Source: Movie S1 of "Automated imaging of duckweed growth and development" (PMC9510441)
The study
The authors set up an automated microscopy and image-analysis workflow to record duckweed plants in 12-well plates and measure their thallus area over time. As a proof of concept they compare Lemna minor (accession 9253, Finland) on semi-solid medium with and without sucrose.

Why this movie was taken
It is the time-lapse of L. minor on Hoagland's medium with 0.7% agarose and 0.5% sucrose; a companion movie shows a plant without sucrose. The condition is taken from the text, as no label in the frames gives it. One duckweed colony was placed per well and is seen from above in a single panel. Imaging is reflected light in natural colour on a macro microscope, with no fluorescent marker; the plant body is a green, leaf-like thallus. The semi-solid medium was used to limit drifting. Images were taken every 60 min for 67 h, with auto-focus each time; apart from ambient room light, the plate was lit only during focusing and acquisition. No clock is printed. Scale bar 5 mm.

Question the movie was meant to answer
How do the size and form of a duckweed colony on sucrose medium behave over about three days?

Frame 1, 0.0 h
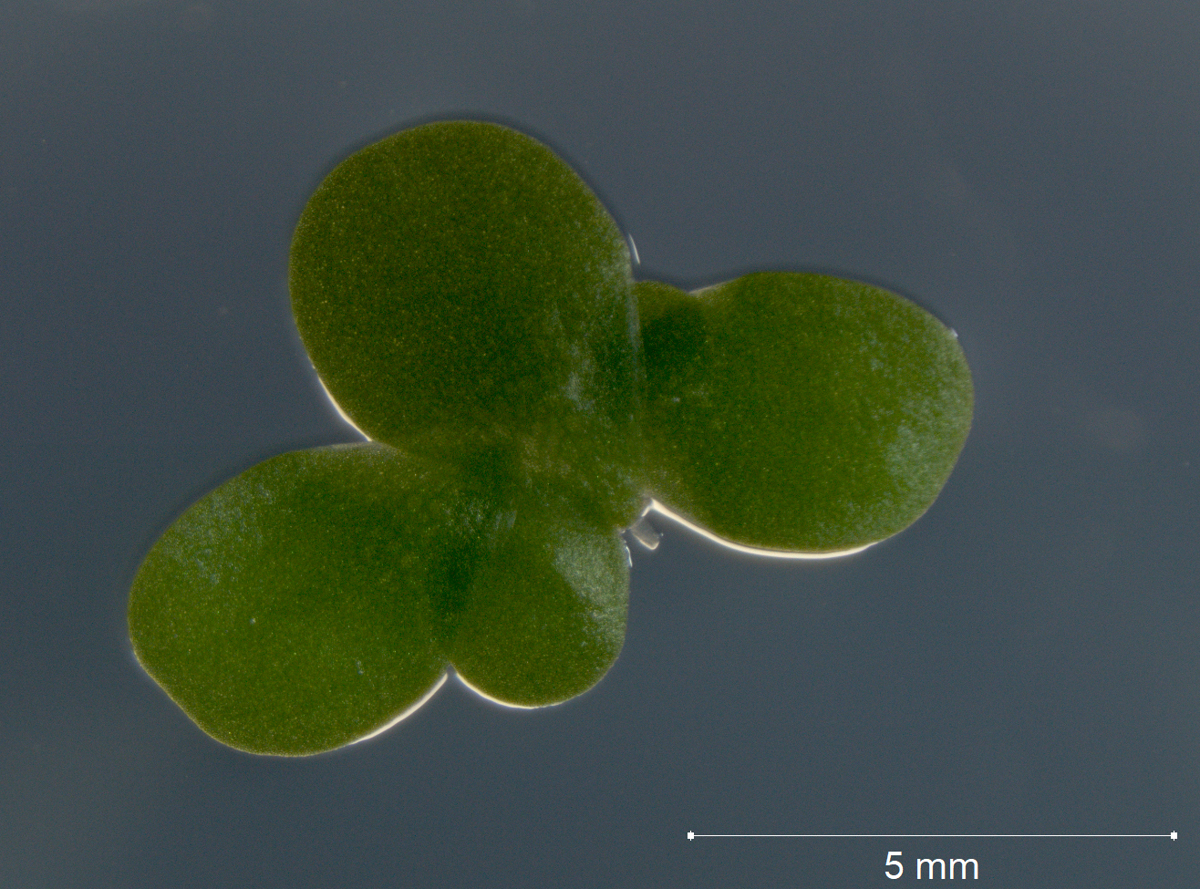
Lemna minor has reduced its body to floating fronds, flattened green thalli that photosynthesise, each normally with a single root beneath. It multiplies mainly by budding: meristematic tissue in two pouches flanking the node near the frond's base produces daughters, which start granddaughters before they separate. A colony is therefore a set of clonal generations joined by short stalks (stipes), and its area grows mostly by cell expansion in young fronds after early cell division. Sucrose in the medium supplies carbon and energy beyond what photosynthesis provides, which matters here because the plate receives only room light and brief imaging flashes. The experiment asks how far the colony expands and changes form on that supply.

At the start, the colony has three large fronds and one smaller one converging on a shared basal region. The largest, about 4.4 mm long from tip to tapered base, is probably the mother, and the two lateral fronds are probably her daughters, one from each pouch. The smaller frond, about 2 mm across, meets the margin of one lateral frond in a dark overlap, so it is probably that frond's own daughter, still leaving its pouch. A small lobe at the base of the other lateral frond, also with a dark patch beside it, may be an emerging bud. The pale stub at the centre could be a stipe remnant or a root. Even green tissue, without yellowing, indicates healthy fronds that retain their chlorophyll.

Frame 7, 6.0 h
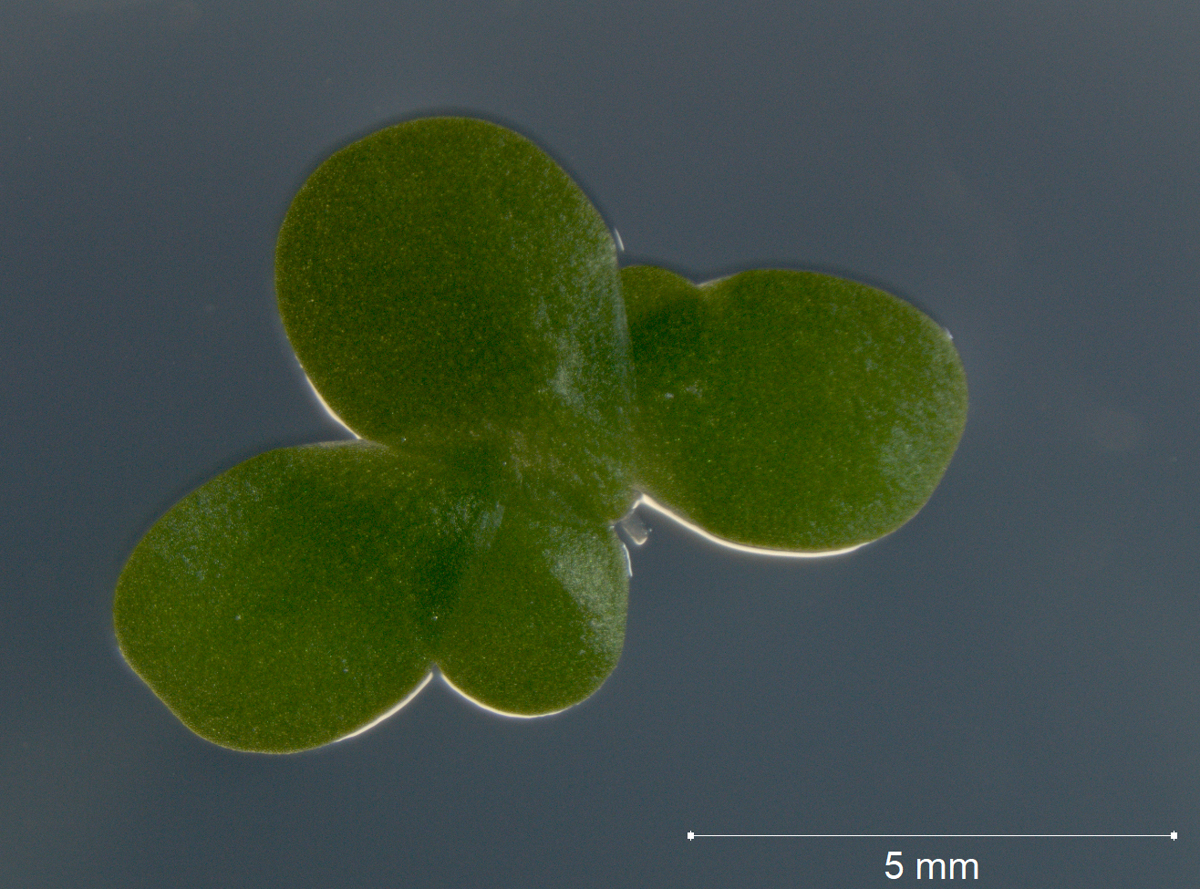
The two youngest fronds are coming out of their parents' pouches while the large fronds hold their size. The small frond's exposed width rises from about 1.8 to 2.0 mm, but this gain is no greater than the distance its lateral neighbour shifts off it. Its own blade moves outward nearly as one piece, by about 0.1 mm, with very little stretching of the visible tissue. That suggests a frond whose outer part is already close to full size, sliding out as growth continues in its hidden base; this would make the lateral frond beside it the parent.

That lateral frond and the mother both shift about 0.15 mm the same way, and the opposite lateral frond only about 0.05 mm, so some drift is mixed with spreading of the colony. The small basal lobe on the opposite lateral frond also protrudes further past the mother's edge. It rises against its parent's margin as well as being uncovered, so it is very likely a daughter emerging from its pouch.

Such growth probably combines some remaining cell division with turgor-driven expansion as walls loosen, supplied by photosynthate, stored carbon and medium sucrose. This movie alone cannot separate those sources. The fronds remain attached and green.

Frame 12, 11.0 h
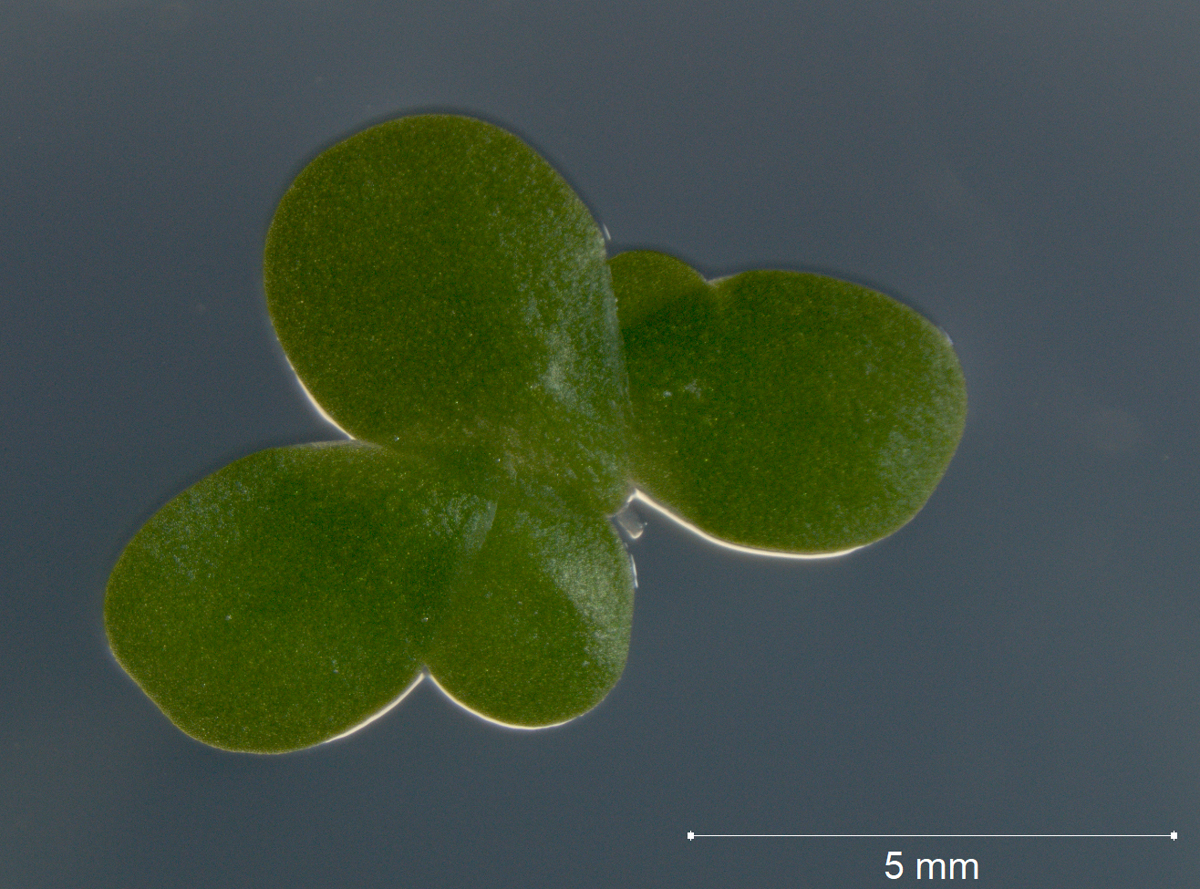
Growth stays concentrated in the two youngest parts of the colony. The small frond widens from about 2.0 to 2.15 mm, and its free margin advances steadily, with no burst. The basal lobe now exposes about 1.0 mm between the mother and its parent frond, up from 0.8 mm. It also rises higher, and its notch with the parent shifts outward along the parent's margin, strengthening the case for a daughter emerging from its pouch.

The older fronds barely change size but are being spread apart. The mother and the lateral frond beside the small one each shift about 0.1 mm away from the opposite lateral frond, whose far edge stays put. Expanding daughters probably wedge their neighbours aside while flexible stipes hold the colony together, though slight drift may contribute.

The dark patch between the small frond and its lateral neighbour fades gradually, perhaps because their overlap is shrinking or their contact is changing. A pigment change is less likely in such a local patch.

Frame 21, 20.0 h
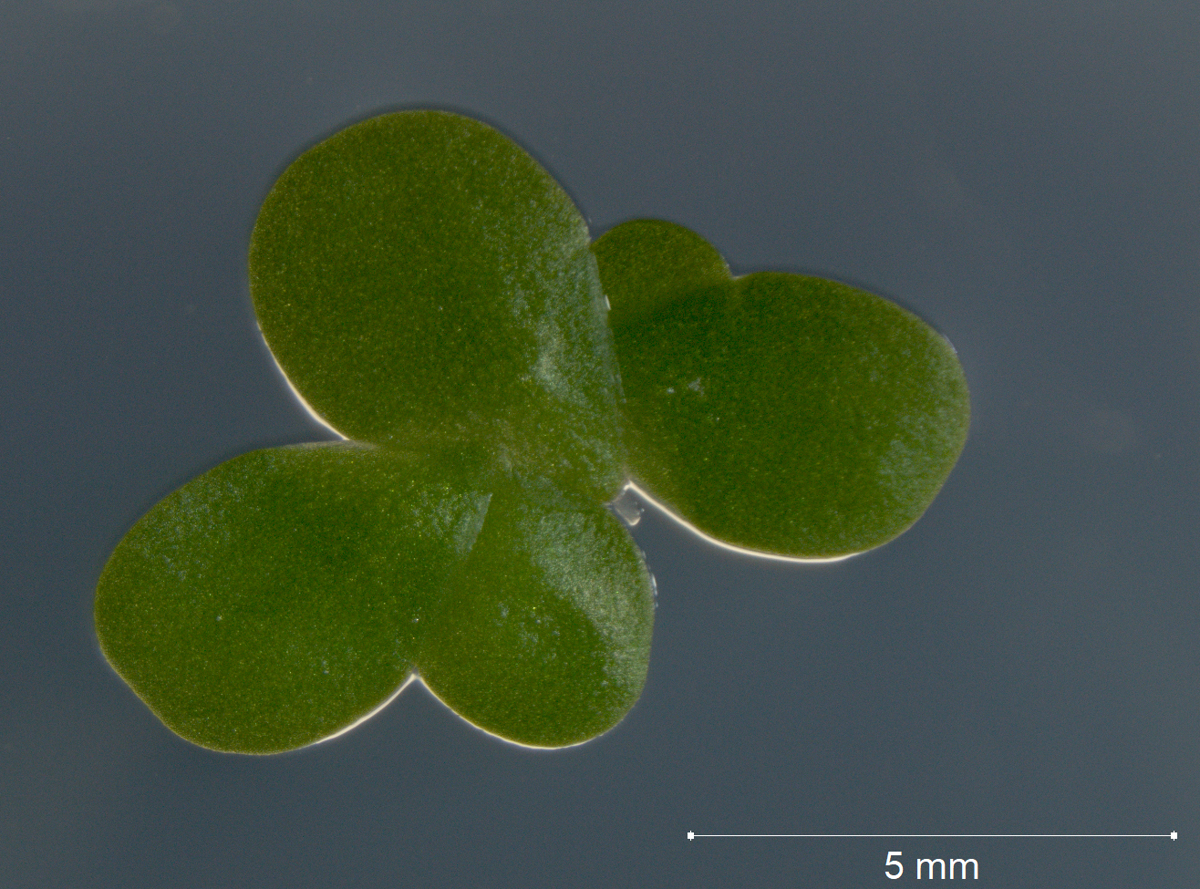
The two youngest parts of the colony keep expanding steadily, while the older fronds change mainly in position. The emerging daughter now exposes about 1.4 mm between the mother and its parent frond, up from 1.0 mm, and rises roughly twice as far above its notch. The parent's margin can be followed across its base, where the tissue darkens abruptly. That fits a thin daughter whose hidden part still lies in the parent's pouch, strengthening the bud reading. The small frond widens from about 2.15 to 2.5 mm, with its free margins advancing about 0.2 mm.

The mother seems to pivot: its distal part moves about 0.15 mm away from the daughter, while its base hardly moves. This favours wedging around a flexible attachment over whole-colony drift. The lateral frond beside the small one shifts outward about 0.1 mm with little enlargement.

No slowdown is visible, so carbon and turgor probably still support expansion, though sucrose's share remains unknown.

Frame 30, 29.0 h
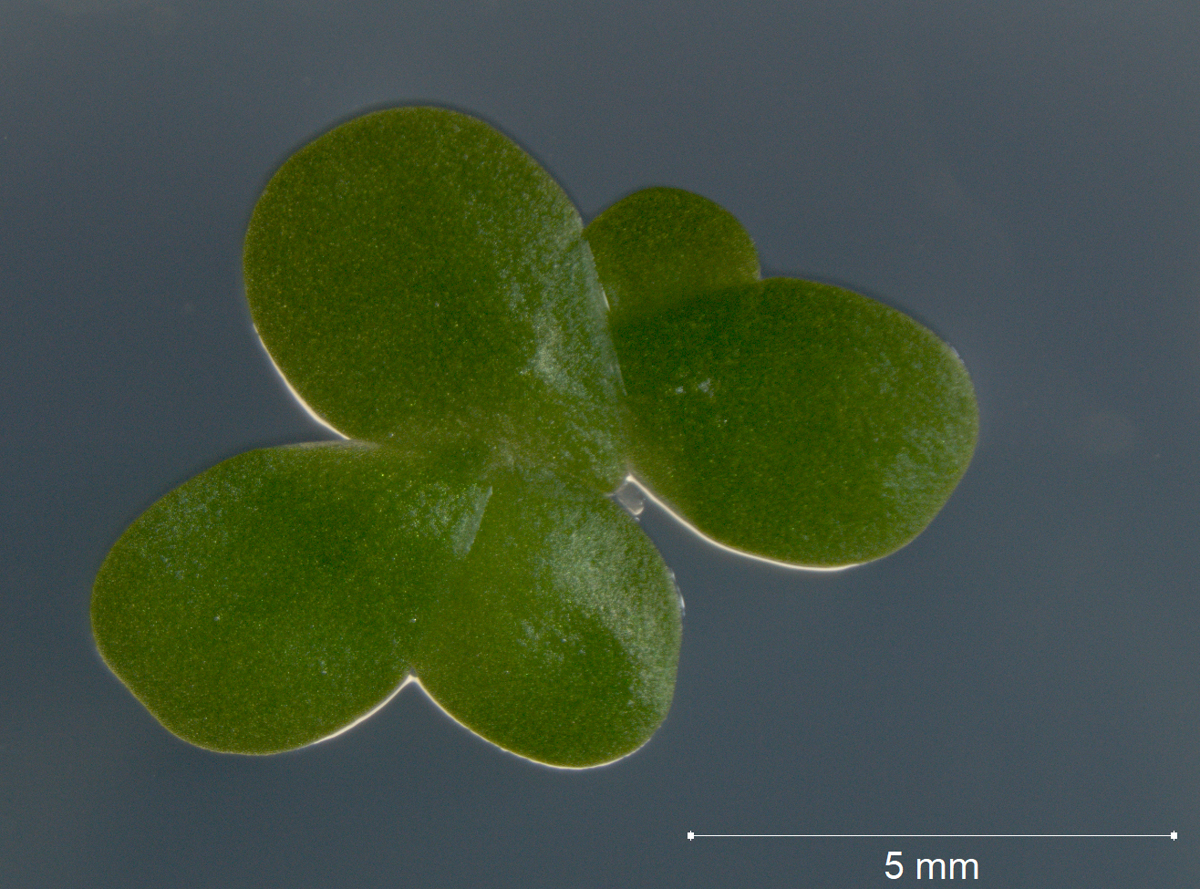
The two youngest fronds still carry most of the colony's growth, and in the small frond that growth now lies close to the pouch. Its exposed width rises from about 2.5 to 2.8 mm, yet natural marks on its outer half keep their spacing and move outward together by about 0.3 mm. Tissue just outside the parent's margin stretches by 10% or more over the same nine hours. The distal blade is therefore nearly finished and is carried outward by expansion of the base, part of it still hidden in the pouch. Stipe elongation could add to this.

The emerging daughter on the other side now exposes about 1.85 mm between mother and parent, up from 1.4, and rises about 1.0 mm above its notch, up from 0.6. Its flank now meets the parent's margin almost at a right angle, so its broad middle is probably clearing the pouch. It too stretches more toward the base than at the tip.

The daughter's parent, whose far edge held still earlier, now shifts about 0.1 mm outward and away from the daughter without measurable enlargement, which suggests slight pivoting. The mother moves by only about 0.05 mm. All fronds stay attached and green, with no sign that growth resources are running short.

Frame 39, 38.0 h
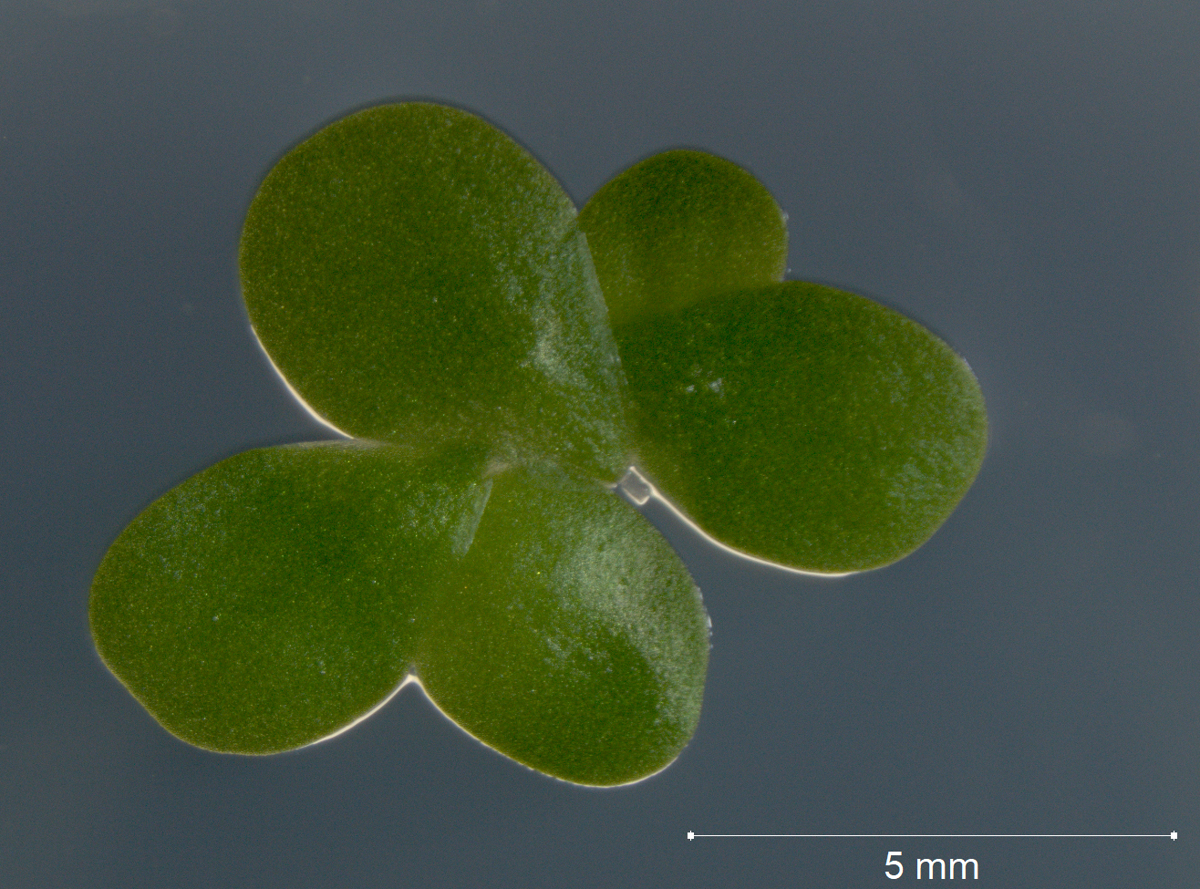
The emerging daughter keeps pushing out of its parent's pouch, and its widest part now appears to be clear. It rises about 1.4 mm above the notch, up from 1.0, with about 2.2 mm exposed between mother and parent, up from 1.85. Its flank now curves slightly inward before meeting the parent's margin. Its exposed tissue stretches by over 10% below the tip region, against a few percent at the tip. The exposed base is also paler than the tip, as expected if basal tissue is younger and holds less chlorophyll; in duckweeds, photosynthetic maturity begins at the distal end and spreads toward the base (PMC13486108). Differences in thickness or lighting could contribute.

The small frond's exposed width rises from about 2.8 to 3.1 mm at its earlier pace. Its outer half again moves out as one piece while tissue near the parent's margin stretches, so basal growth continues to deliver finished blade without a burst.

The daughter's parent shifts another 0.1 mm outward and the mother about 0.05 mm the other way, consistent with continued wedging. The opposite lateral frond is essentially unchanged. The blunt, colourless stub is more exposed and slightly turned, which favours a stipe remnant over a root, though not conclusively.

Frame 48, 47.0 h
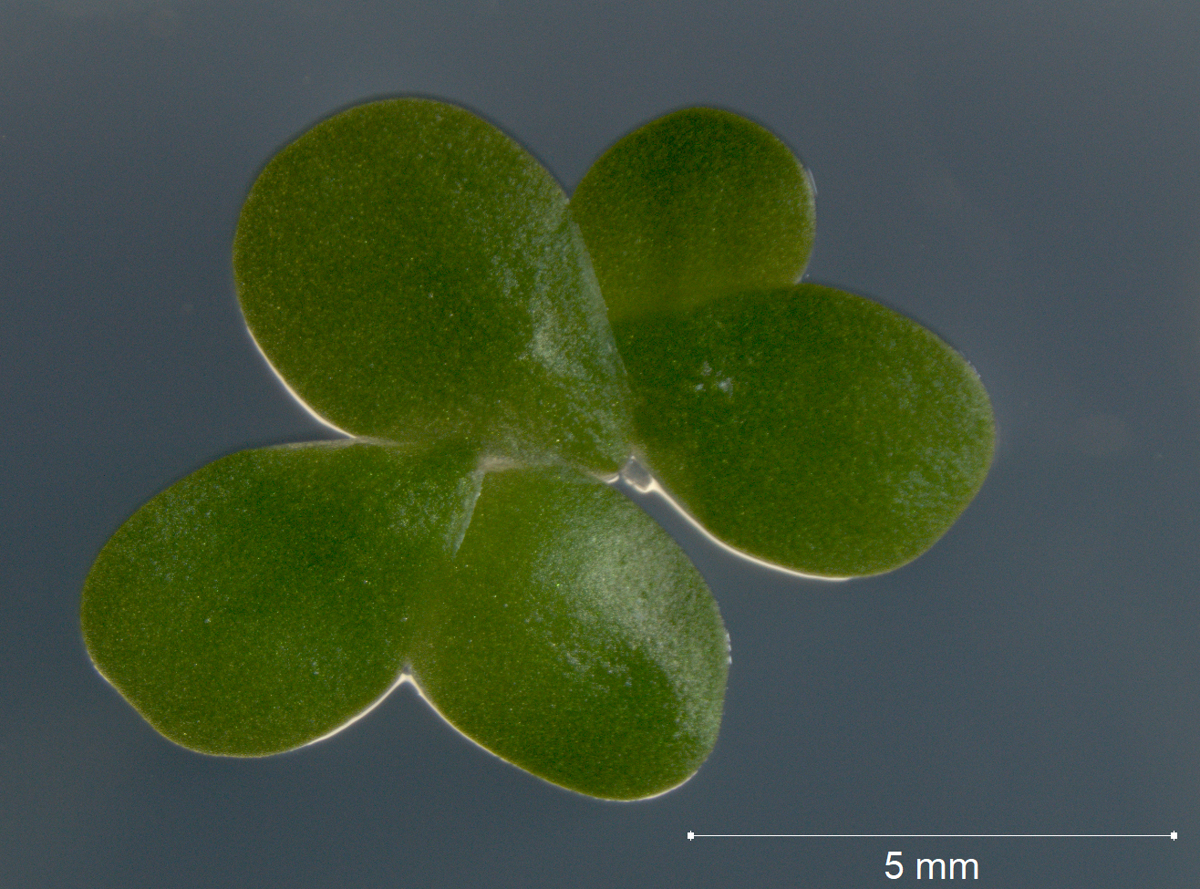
The emerging daughter is now the fastest-growing frond, with its exposed base probably still expanding. Steadily over these nine hours, it rises from about 1.4 to 1.85 mm above the notch and exposes 2.5 mm of width, up from 2.2. Its flank curves further inward toward the parent's margin, confirming that the broadest part has cleared the pouch. The exposed base remains paler than the tip, consistent with tip-to-base maturation.

The small frond broadens only from about 3.1 to 3.3 mm, perhaps an early slowing as its cells mature, although the difference is close to measuring error.

Surface marks on the daughter's parent move outward about 0.1 mm, at least as far as its outer edge. This favours bodily displacement over residual growth, supporting wedging. The stub shifts about 0.1 mm along with the mother's base, suggesting attachment there, as expected for a remnant of the mother's own stipe. The pale seam between the mother and small frond becomes clearer, so their overlap is probably decreasing, but the colony remains together and green.

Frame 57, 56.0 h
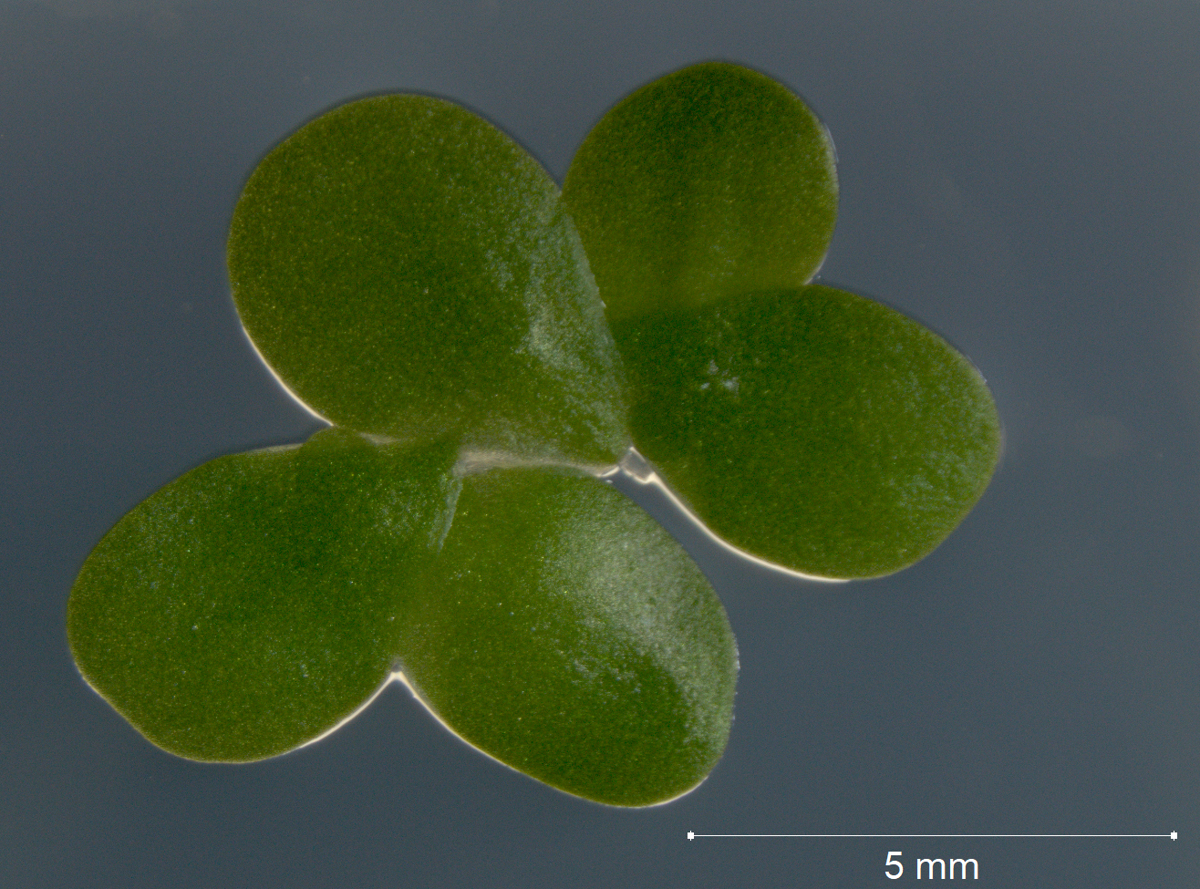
The small frond's parent appears to be starting a second daughter, from the pouch on its other side, while the colony's older emerging daughter keeps lengthening. A rounded outline shows as a darker patch through the parent's blade by about 49 h, beside the mother, and crosses its previously smooth margin at about 51 h. By 56 h it forms a lobe about 0.6 mm across at its exposed base. A thin bud lying against the parent inside its pouch would darken the blade in this way before emerging. The parent moves outward about 0.15 mm without enlarging, so part of the lobe may simply be uncovered by the mother.

The older daughter holds its pace, rising from about 1.85 to 2.3 mm above the notch and widening from 2.5 to 2.8 mm. Its lowest exposed tissue stretches by roughly 40% in these nine hours, while its tip no longer stretches. The base stays paler, so growth and greening both appear to finish at the tip first.

The small frond's tip advances only about 0.1 mm, down from about 0.25 mm in the previous nine hours; most of its further gain in width comes from its parent drawing away. Its basal growth is therefore slowing as its cells mature. The seam between it and the mother widens, so the fronds continue to spread while remaining together and green.

